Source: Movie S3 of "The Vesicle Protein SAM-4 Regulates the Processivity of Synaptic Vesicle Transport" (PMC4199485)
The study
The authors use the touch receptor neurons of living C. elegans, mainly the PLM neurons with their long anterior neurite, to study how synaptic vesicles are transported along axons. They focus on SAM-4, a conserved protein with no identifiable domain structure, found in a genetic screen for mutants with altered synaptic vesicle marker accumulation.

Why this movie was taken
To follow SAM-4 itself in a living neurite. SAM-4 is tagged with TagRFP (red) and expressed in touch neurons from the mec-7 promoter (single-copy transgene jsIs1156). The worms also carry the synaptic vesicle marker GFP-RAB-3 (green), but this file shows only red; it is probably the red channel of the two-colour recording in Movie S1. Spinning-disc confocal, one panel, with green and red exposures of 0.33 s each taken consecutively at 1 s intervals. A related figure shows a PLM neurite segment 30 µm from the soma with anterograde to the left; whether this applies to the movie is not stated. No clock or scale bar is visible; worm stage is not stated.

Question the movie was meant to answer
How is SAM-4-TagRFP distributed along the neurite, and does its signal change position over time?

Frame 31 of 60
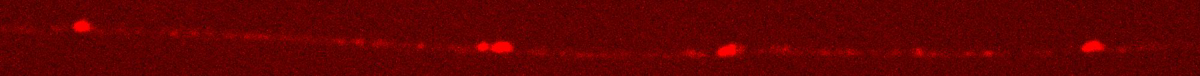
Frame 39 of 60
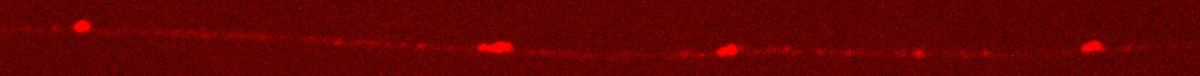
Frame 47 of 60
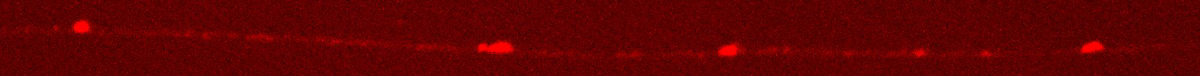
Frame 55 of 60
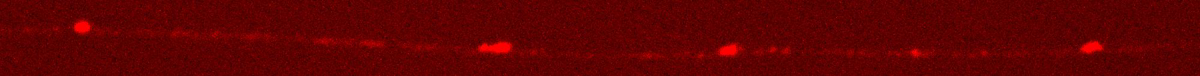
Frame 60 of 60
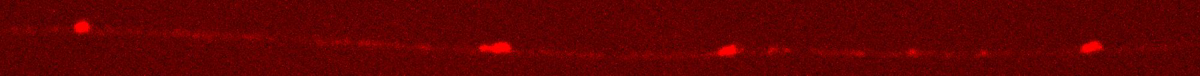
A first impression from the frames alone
When the pair bridges, the smaller member shrinks and the new signal attaches to the larger member as a third lobe. Seen: in frame 31 the members are separate and the smaller one is nearly round. By frame 33 signal fills the gap, mostly along one edge, and the smaller member is visibly flatter. It stays flatter to frame 60. In frames 36, 39, 47 and 55 the remaining notch lies between the smaller member and the bridge, so the bridge looks like an extension of the larger member or a separate third body. The peak of the larger member hardly moves, so the two members did not simply slide together. Inference: material may have passed from the small member into the gap, a hidden third compartment may have swung into view, or a tubule may link the two. The earlier filling (about frames 9-14) reversed fully without lasting flattening, so these may be two different events. Bleaching alone would not shrink one member within about 2 s, but a local rotation or depth change could.

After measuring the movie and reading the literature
Gap between two neighbouring protein clumps suddenly fills
Once, in one nerve fibre of one living worm, the gap between two bright clumps of the transport protein SAM-4 filled within about a second and stayed filled on the larger clump's side; the smaller clump dimmed then too, but it was shrinking throughout, and clipped single-plane images cannot show whether anything passed between them.

This rests on one event, at one pair of SAM-4 bodies, in one worm. The tests that would settle its cause (unclipped red, z-stacks, photoactivation of one body) cannot be run on these files. Movies S1 and S2 are the same recording and give no independent repeat.

The reader saw the gap between a small and a large body fill around frame 33, the small body shrink, and the new signal attach to the larger body.

The filling is real in red. After drift correction the gap signal steps up 39% at frame 33 (F=76). In a scan of 1155 positions along the neurite, a lasting step this clear occurs in only two windows, both in this gap. Reference bodies b1 and b4 do not step. The notch moves from x=490 to 486-488, putting the lobe on the larger body's side, although in red it drifts back after frame 54. Green GFP-RAB-3 rises at the same frame and its notch moves the same way, but about half of all positions show as large a change at some time (551 of 1155) and its best trend step is frame 5. Whether the lobe carries RAB-3 is thus unproven.

The shrinkage is half right. The small body's brightest area falls 20% at frame 33, its sharpest such drop, and its top edge recedes 0.7 px. But it loses area all through the movie, about 101 to 57 px. Its largest fall in total red is at frame 12, and with the trend removed the step at frame 33 is not significant (F=2.7). The earlier filling therefore also went with a lasting loss, so the reader's contrast between two kinds of event fails.

Cause is untested. Red lost by the small body (1786) nearly equals red gained in the gap (1844), but both bodies clip at 255, and the whole pair rises 3% above its trend (F=8.7), which a depth change would explain. A neighbouring body shifts about a pixel within the next few frames. I favour a subcompartment shifting within the site (about 45%) over tilt or depth change (about 30%) and true transfer (about 20%), without strong confidence.

The paper says only that SAM-4 and RAB-3 particles move together; Figure S6B, the one figure of this experiment, shows a single moving particle. Clusters that split, shed and merge are described in mammalian axons. What is left is one new instance of a known kind, of modest interest.

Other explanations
1. Tilt or small depth change, no transfer (about 30%). For: one focal plane; about 1.6 px slow y drift; the pair's red rises slightly above trend at f33; a neighbouring body, b3, shifts about 1 px left over f32-36 (centroid 727.7-727.9, then 728.9 at f32 or 33, then 726.5-727.2), and green of b3 steps +8.1% (F=18.7), though green changes there are common. Against: b1 and b4 do not step; the large body's top edge is still.
2. Material passes from the small to the large body (about 20%). For: small-body loss (-1786) nearly equals gap gain (+1844), sum +58; the brightest area falls most at f33. A clip-aware three-Gaussian fit lowers the small body from about 20 (f31-32) to about 15 (f35-38), in arbitrary units, but the fit often hits its limits and swaps signal between components, so it is weak. Against: values are clipped; a larger loss at f12; detrended small-body vs gap r=-0.10; no green loss.
3. The two bodies simply slide together (<5%). Against: the large body's top and bottom edges stay put, and the green small-body centroid wanders only between x 40.7 and 43.7 with no step at f33.
4. Noise, bleaching or clipping alone: <3% for the gap filling; a likely contributor to the gradual shrinkage, since b3 also loses about a third of its area.

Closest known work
Nearest opened: PMC3512030 (passages read). syn-GFP clusters in mouse GABA axons split, shrink and reappear at neighbouring sites; the authors say they cannot tell exchange from independent loss and gain, the same ambiguity as here. Differs: mouse, 20 s to 30 min frames, not SAM-4.
PMC2908741 (passages read): vesicle packets in hippocampal axons merge with and shed from stable puncta; photoswitching shows real exchange between boutons. Differs: rodent; exchange was demonstrated there and is not here.
PMC11081264 (passages read): C. elegans carriers are heterogeneous, some carrying lysosomal and vesicle proteins together; no joining of stationary bodies in the passages read. It cites a 2023 J Cell Sci paper on stationary cargo clusters (jcs.261223) that my search did not return; not opened.
PMC7478246 (passages read): myrlysin/LOH12CR1, the mammalian SAM-4 homologue, in lysosome transport. Differs: rodent, no merging in the passages read.
PMC7578807 (abstract opening only): about 1 micron actin-driven vesicle moves.
Left as new: one instance, with SAM-4-TagRFP in a worm touch neuron, of an abrupt gap filling between two stationary bodies.

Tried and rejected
- Independent repeats: none; S1 and S2 are the same recording.
- Particle entering from outside: none seen at f31-33; a paused green particle to the right reaches the pair only at about f41.
- Image jump or duplicated frames: rejected.
- Spatial specificity: passed in red (2 of 1155 windows for the lasting step), failed in green (551 of 1155 for the 6-frame change). My earlier use of green as strong confirmation is withdrawn.
- Mass balance as proof of transfer: rejected because of clipping, the larger loss at f12 and the rise of the pair above trend.
- Small-body vs gap anticorrelation: r=-0.10.
- Clip-aware three-Gaussian fit to recover true intensities: unreliable, lobe position at its limit in most fits.
- Green left-edge measurement of the small body: unstable (SD up to 36 px), not used.

